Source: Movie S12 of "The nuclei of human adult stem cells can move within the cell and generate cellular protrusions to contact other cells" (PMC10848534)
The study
The authors culture mesenchymal stem cells from the bone marrow of healthy human donors, put them in neural induction medium (serum-free medium with retinoic acid and dibutyryl cAMP), and follow the cells and their nuclei by live imaging and by staining of fixed cells.

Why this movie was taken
It is one of a set following individual nuclei after neural induction. Cells were transfected with histone H2B-eGFP, so green marks chromatin in the nuclei of expressing cells; the cytoplasm and cell outline are not labelled, and untransfected cells are not seen. Single panel, fluorescence only, widefield microscope, 40X objective. The methods give one image every 10 min, within the first 70 h after induction medium was added; no clock or scale bar is seen in the two frames checked. A white arrow in the first frame points to the nucleus to follow. Other labelled nuclei are partly in view at the edges at the start.

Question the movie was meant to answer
What, if anything, happens to the shape and position of the indicated nucleus over time in neural induction medium?

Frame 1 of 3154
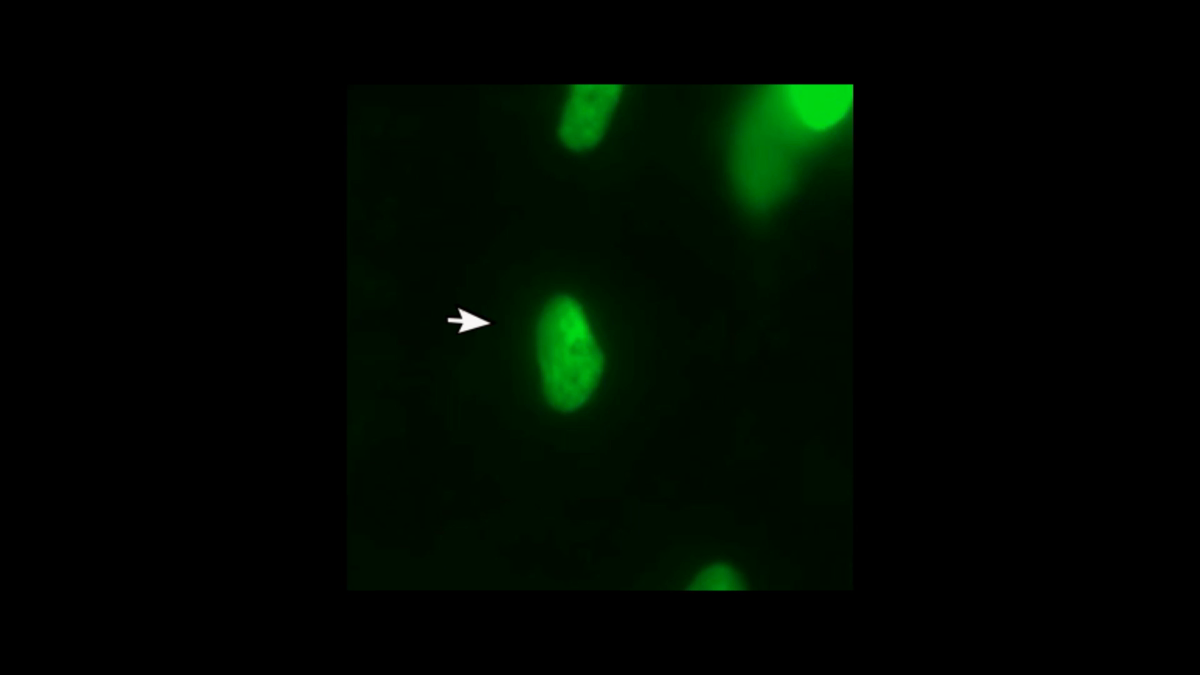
The indicated mesenchymal stem cell is in interphase: its H2B-eGFP chromatin is spread through a single smooth, elongated nucleus, with no condensed chromosomes or fragments. The small dark area inside is probably a nucleolus, where histone-bound DNA is sparse, and the brighter patch beside it is either denser chromatin or a thicker part of the nucleus. The faint angle along one flank hints at uneven load, but one frame cannot show a force.

In spread, adherent stromal cells, actin stress fibres generally flatten and stretch the nucleus, while microtubules and their motors position it through linker proteins in the envelope. The lamina, especially lamin A/C, and the chromatin itself resist deformation. Retinoic acid acts through nuclear receptors and dibutyryl cAMP activates PKA; in many cells, raised cAMP also lowers RhoA-driven contractility, so cells retract and round up. Serum withdrawal removes another contractile stimulus. The experiment asks whether this nucleus moves, turns or changes shape under these conditions.

Neighbouring nuclei already differ: one is a narrow rod, while another is very bright beside a blurred one, perhaps in cells that have rounded up above the focal plane. The cell bodies are unlabelled, so cytoskeletal causes must be inferred.

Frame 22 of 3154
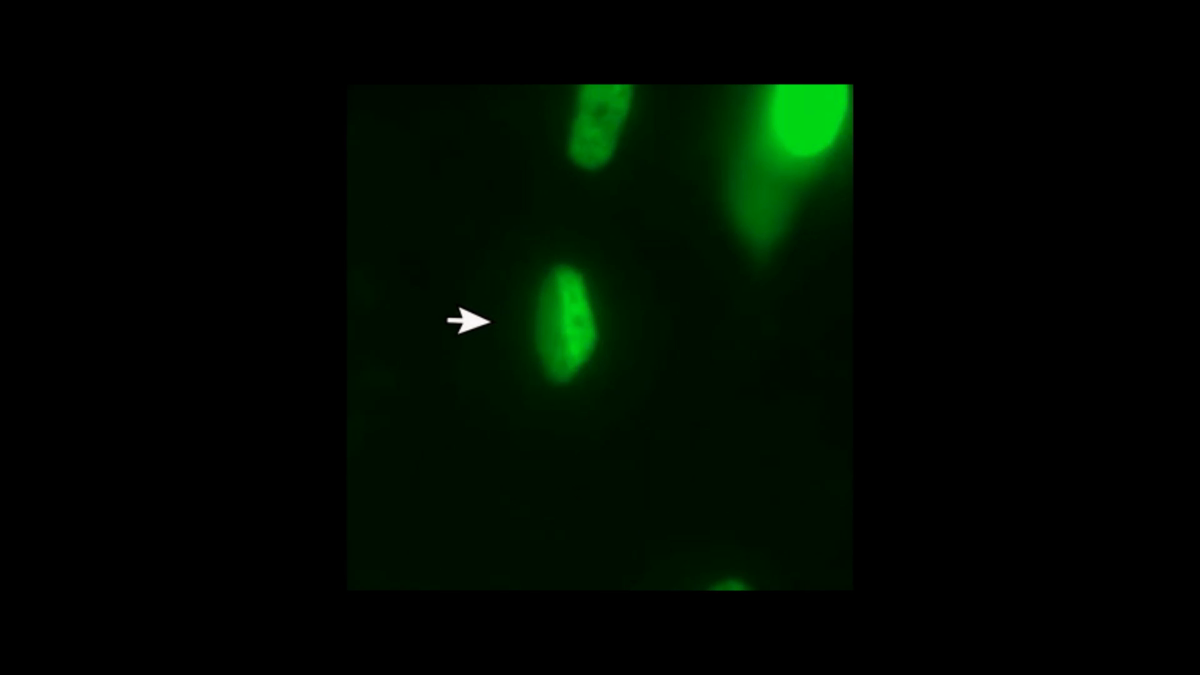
The nucleus is being moved and reshaped within what is still an interphase cell. It travels about a quarter of its length along its long axis, toward the rod-shaped neighbour. That neighbour and the very bright nucleus shift the opposite way, so stage drift cannot explain all of this.

Its length barely changes, but it narrows slightly and a lengthwise boundary sharpens step by step, separating a dim flank from a brighter one that keeps the probable nucleolus. In widefield, the brighter flank is probably thicker chromatin, so the envelope may be creased or grooved, or the nucleus may be tilting. A stress fibre pressing along it, or uneven slackening of cortical tension, could do this, and the sharper angle on the bright flank fits uneven load. Actin is unlabelled, so this remains a guess.

At one image per 10 min, these few distinct positions probably span about half an hour, a pace compatible with motor or actomyosin transport, or with the whole cell shifting.

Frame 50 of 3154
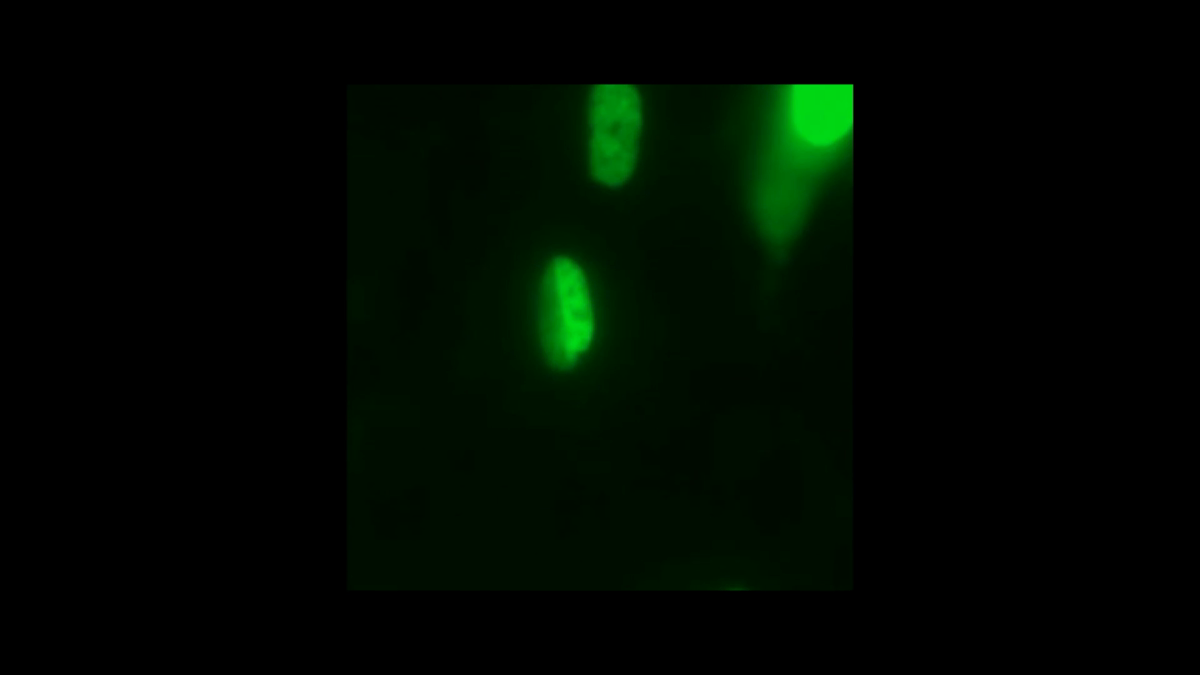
The marked cell is still reshaping its interphase nucleus while moving it more slowly, roughly another seventh of its length toward the rod-shaped neighbour in about 40 min. The nucleus narrows by about a sixth at its middle and shortens only slightly, so its projected area falls by about a tenth. Reduced flattening, with the nucleus growing taller, could do this, but tilting could too.

The brighter flank loses its sharp angle and curves outward, then ends in an abrupt shoulder just short of one pole, while the dim flank continues past it. This step in the outline favours a real groove or fold in the envelope over simple tilt of a smooth nucleus. The lamina is probably buckling under local cytoskeletal load, though neither is labelled. Chromatin on the bright flank looks more mottled, but it shows no mitotic condensation or fragmentation.

The rod-shaped neighbour advances toward this nucleus and turns more upright, while the very bright one draws back toward the edge of view. Each cell therefore appears to position its nucleus on its own.

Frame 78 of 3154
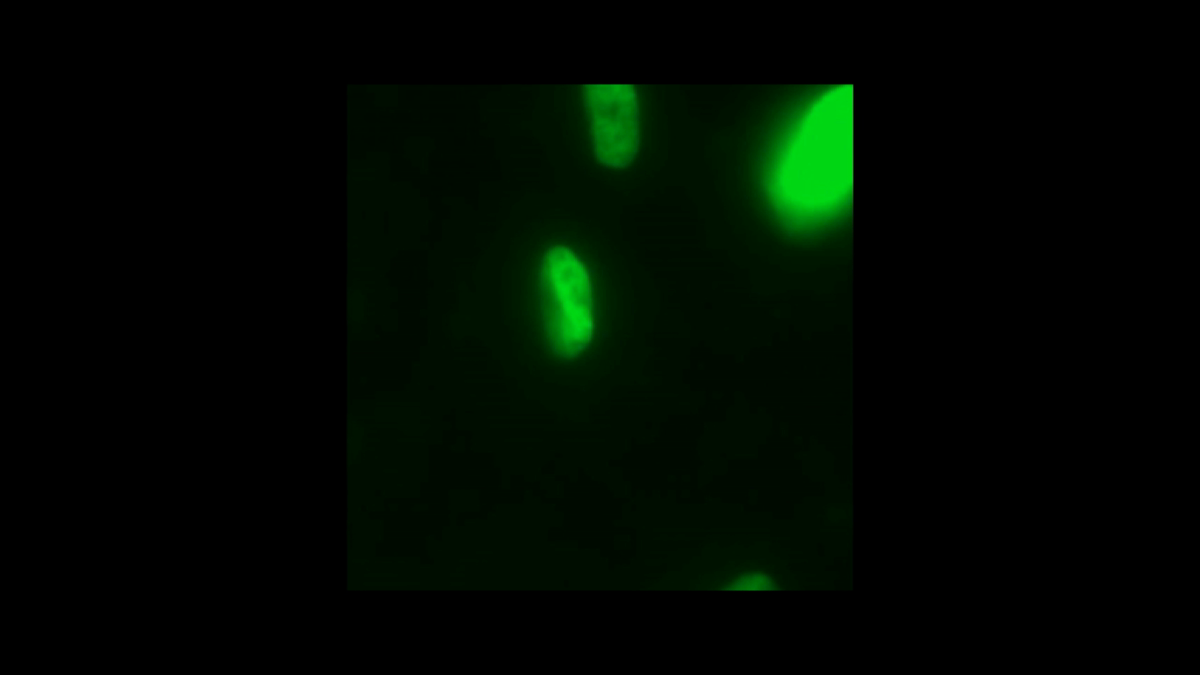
The marked cell is shifting the fold in its interphase nucleus: the lengthwise boundary becomes a bright oblique ridge crossing the middle, while the dim flank near one pole brightens. The abrupt shoulder at the other pole softens, and length and width barely change. The ridge turns more than the nuclear outline, so the lamina is probably deforming locally as cytoskeletal load moves, although rolling about the long axis could also contribute. Chromatin shows no mitotic condensation or fragmentation.

This nucleus, the rod-shaped one and another entering from the opposite side all shift the same way, so stage drift may explain much of that motion. The rod moves slightly farther, opening the gap.

The very bright neighbour's tapered, faintly labelled extension shortens, and its signal broadens into one saturated mass moving the opposite way. The cell is probably retracting a process and moving its nucleus into it, perhaps with excess H2B-eGFP in the cytoplasm; saturation hides the nuclear shape.

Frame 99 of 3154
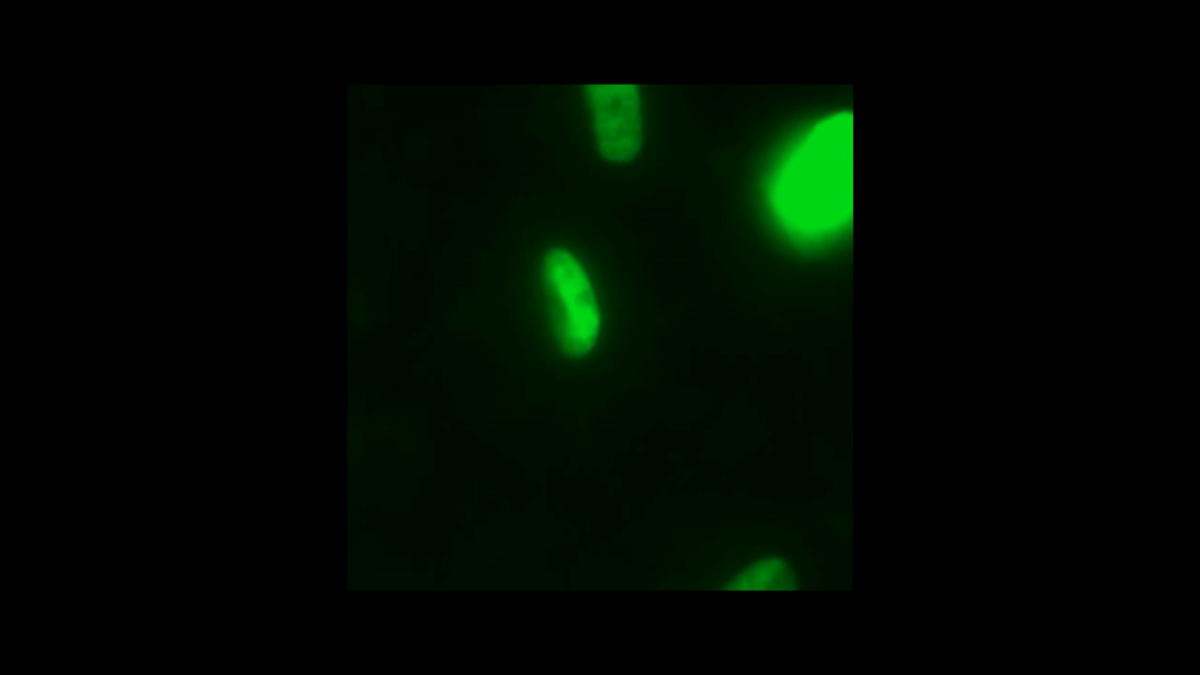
The marked cell is bending its interphase nucleus into a bean shape while holding it almost in place. Its axis turns by several degrees, mainly as the pole away from the rod-shaped neighbour swings sideways. The oblique ridge becomes the inner border of a curved bright body, and the dim flank shrinks to a narrow fringe in the shallow hollow beside it. The opposite flank, still angular midway through, rounds into a smooth arc.

The fold is thus giving way to curvature of the whole nucleus, probably because cytoskeletal load now indents one side while the opposite lamina stretches smoothly. Rolling that hides the dim flank could add to this. The chromatin still shows neither mitotic condensation nor fragmentation.

The rod and the nucleus entering from the opposite side shift one way, while the saturated neighbour keeps moving the other way, so drift alone cannot explain the motions. That neighbour's rounded rear is now in view, supporting forward movement of a compact, possibly rounded cell body or nucleus.

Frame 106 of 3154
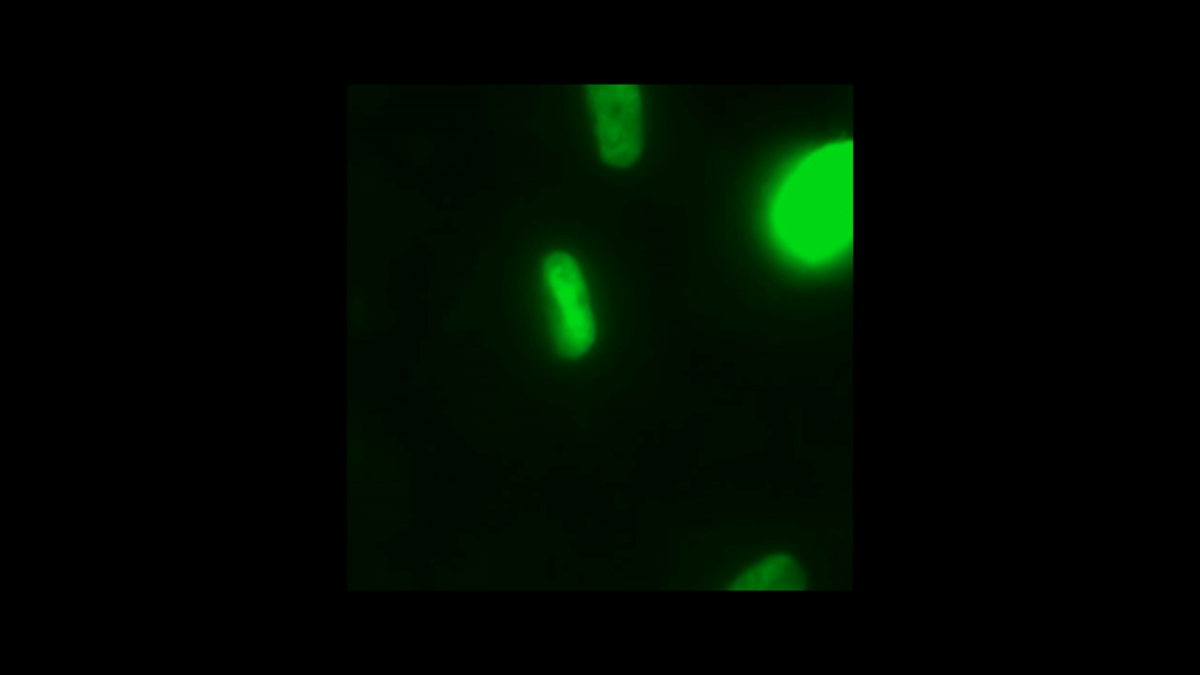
The marked cell is partly undoing the bend in its interphase nucleus while holding it almost in place. The convex flank flattens until the nucleus is a straighter, slightly narrower rod with a shallow waist, and its length barely changes. The dim fringe persists beside the hollow at the pole away from the rod-shaped neighbour. Such quick reversal suggests the bean shape was temporary: the load was probably shifting or easing while lamina and chromatin recoiled elastically, or pressure moved to the opposite flank. Rolling could contribute, and the brief blurring midway fits a small change in height or focus. The chromatin remains decondensed and unfragmented.

The saturated neighbour travels about a third of the marked nucleus's length past it and becomes rounder, losing its tapered rear. A faint wisp behind it may be a retraction fibre or bleb, consistent with rear retraction in a compact cell. The rod-shaped nucleus edges toward the marked one, slightly closing the gap, and the nucleus on the opposite side moves mainly sideways. These differing directions again point to independent movement.

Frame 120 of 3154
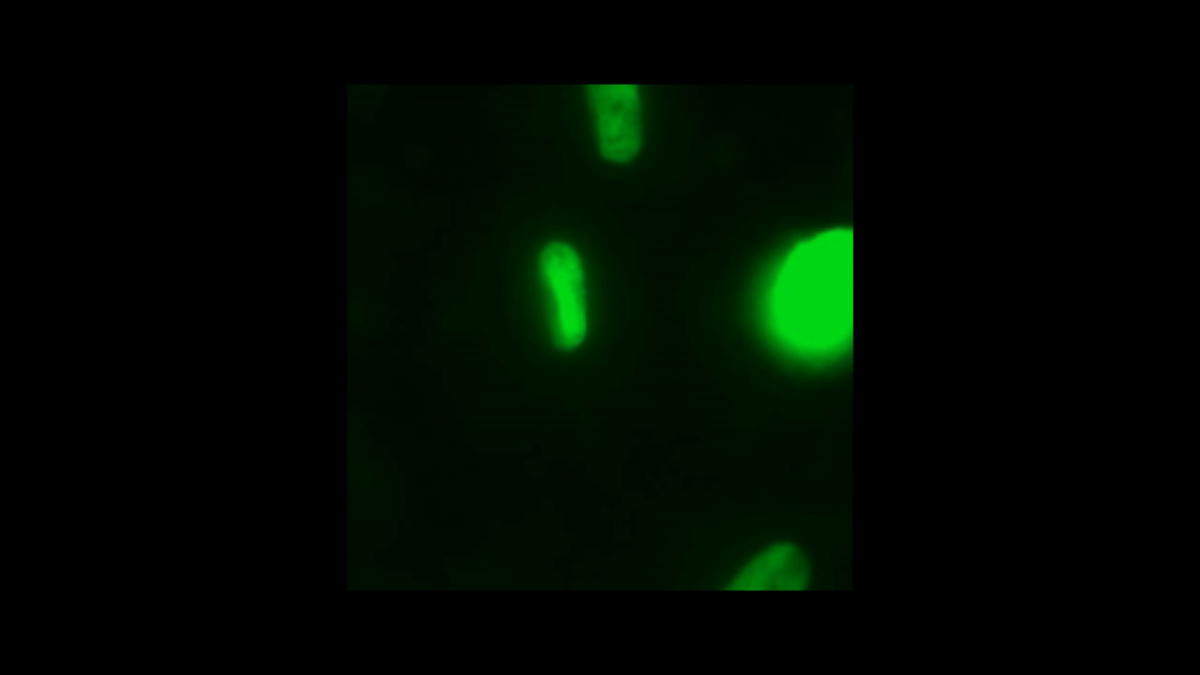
The marked cell is reshaping its interphase nucleus from an even rod into a club: the pole facing the rod-shaped neighbour broadens, while the far pole narrows by roughly a fifth and the overall length holds. The angle on the convex flank flattens first, then that side straightens and the bright ridge extends along it into the narrow pole. The opposite hollow persists, so the recoil noted earlier was only partial. Cytoskeletal load is probably squeezing the far half from the side and displacing chromatin and nucleoplasm toward the other pole, though rolling could contribute. The chromatin still shows no mitotic condensation or fragmentation.

This nucleus, the rod and the nucleus opposite all shift the same way, so much of this motion may be drift; the gap to the rod closes only slightly.

The saturated neighbour moves steadily the other way by about four-fifths of the marked nucleus's length. Its rear becomes angular, then notched, which suggests uneven retraction or blebbing of a motile cell rather than a rigid body being carried along.

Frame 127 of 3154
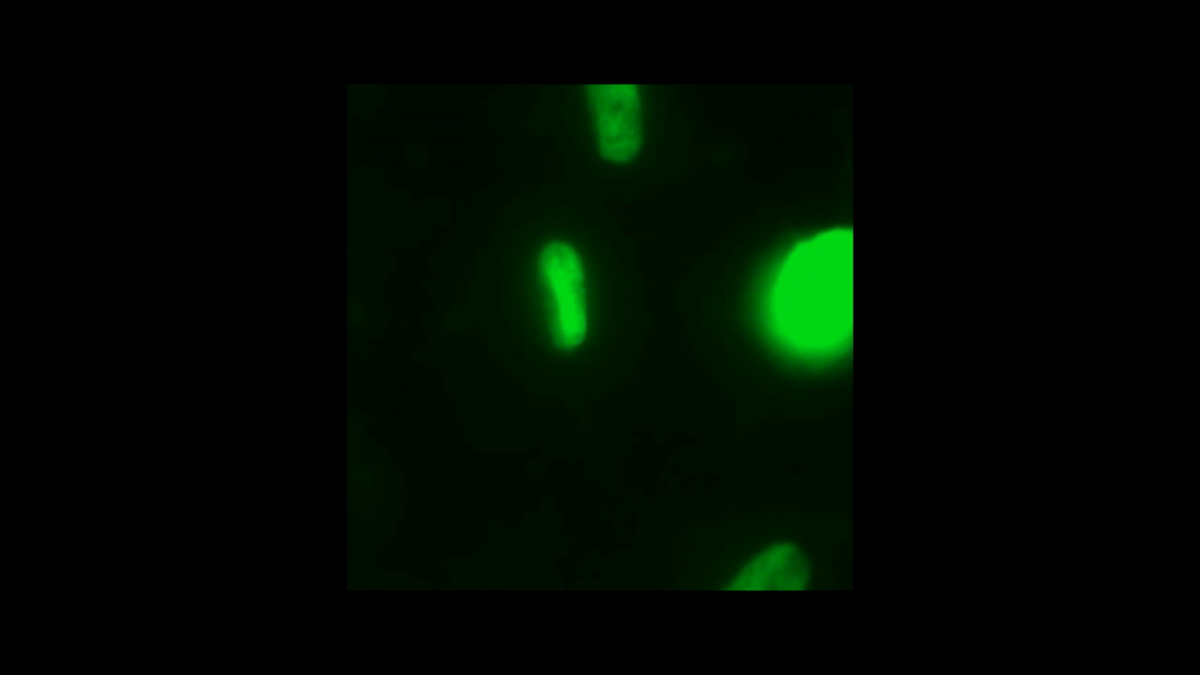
The marked cell shows no new nuclear behaviour here. Its interphase nucleus keeps the same club shape, bright lengthwise ridge and hollow flank, and every neighbour, including the saturated cell that had been moving steadily, keeps its position and outline down to the notch in its rear.

Such complete stillness, even in the fastest-moving cell, probably means that the movie is repeating one 10-min exposure. It therefore does not show that cytoskeletal load has balanced or that the lamina has settled, and whether the narrowing of the far half lasts or recoils, as the earlier bend partly did, remains open.

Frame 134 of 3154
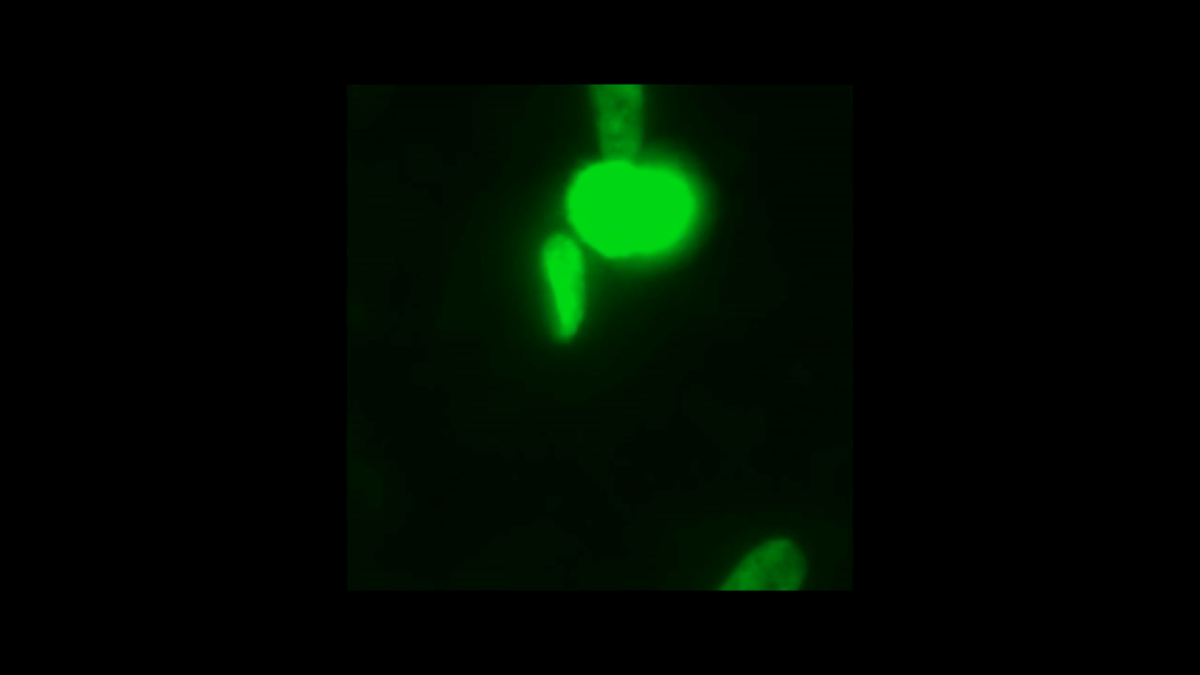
The marked cell is squeezing its interphase nucleus further, turning the club into a teardrop. The far pole tapers almost to a point, the bright ridge becomes a wedge inside it, and overall length holds. The far-end narrowing has therefore continued rather than recoiled, probably as lateral cytoskeletal load pushes chromatin and nucleoplasm toward the broad pole, though rolling could contribute. The nucleus advances slightly toward the rod; the nucleus opposite shifts partly the same way, so some of this is drift. Mitotic condensation and fragmentation remain absent.

The saturated body now lies between the marked nucleus and the rod. If it is the same cell, it covered about two nuclear lengths in a single step, much faster than before and in a new direction. This suggests a rounded, weakly attached cell carried by fluid, weakening my earlier crawling interpretation. One sharp lobe and one hazy lobe suggest different heights; saturation cannot distinguish two cells from one blebbing cell. Because the marked nucleus tapers at the pole away from this body, direct pressure is an unlikely cause.

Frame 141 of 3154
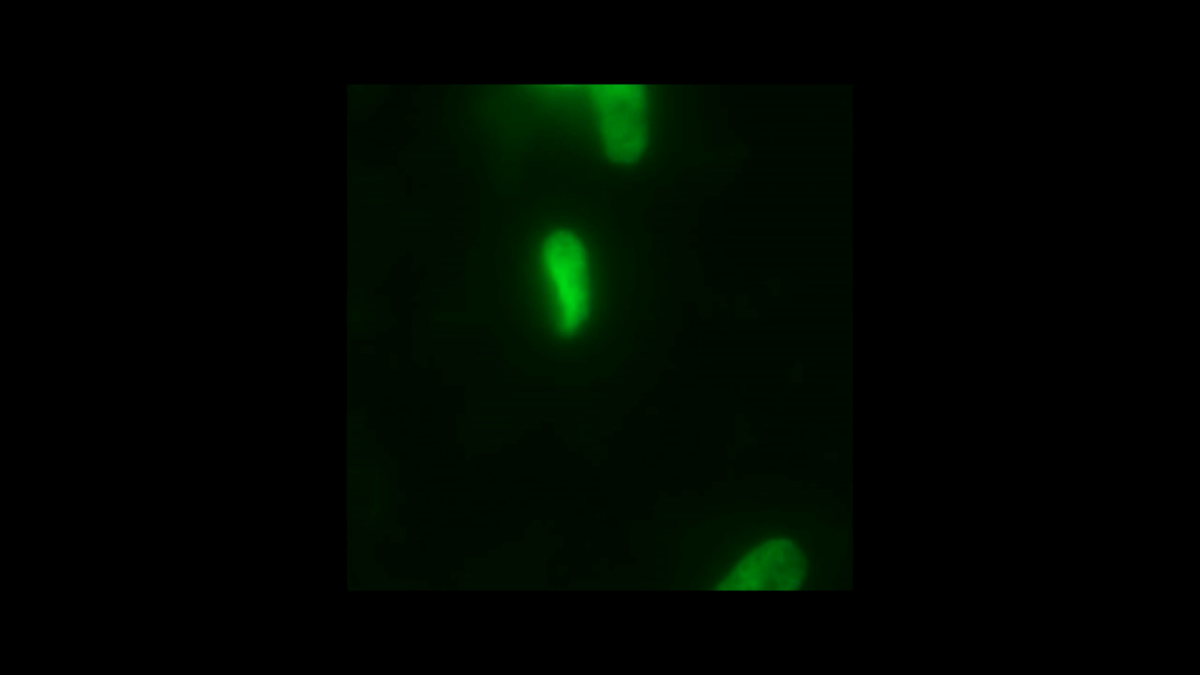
The marked cell keeps its interphase nucleus tapered after the saturated body has gone, so that body was not holding the nucleus in this shape. The broad pole, hollow flank and bright wedge running into the narrow pole all persist at nearly unchanged length, while the dimmer flank opposite the hollow bulges slightly. Sustained lateral load from the cell's own cytoskeleton remains the likelier cause, though a lamina fold that has not recoiled could also hold the shape. The nucleus edges toward the rod by only a few percent of its length. It looks dimmer partly because the neighbour's glare is gone, so this does not show chromatin loss. Finely mottled chromatin is visible at the broad pole, without mitotic condensation or fragmentation.

The saturated body leaves in a single step, leaving haze and then a bright rim at the edge of view beside the rod. This second jump strengthens the idea of a rounded, weakly attached cell carried by fluid. The rod's blunt pole, now uncovered, looks intact.

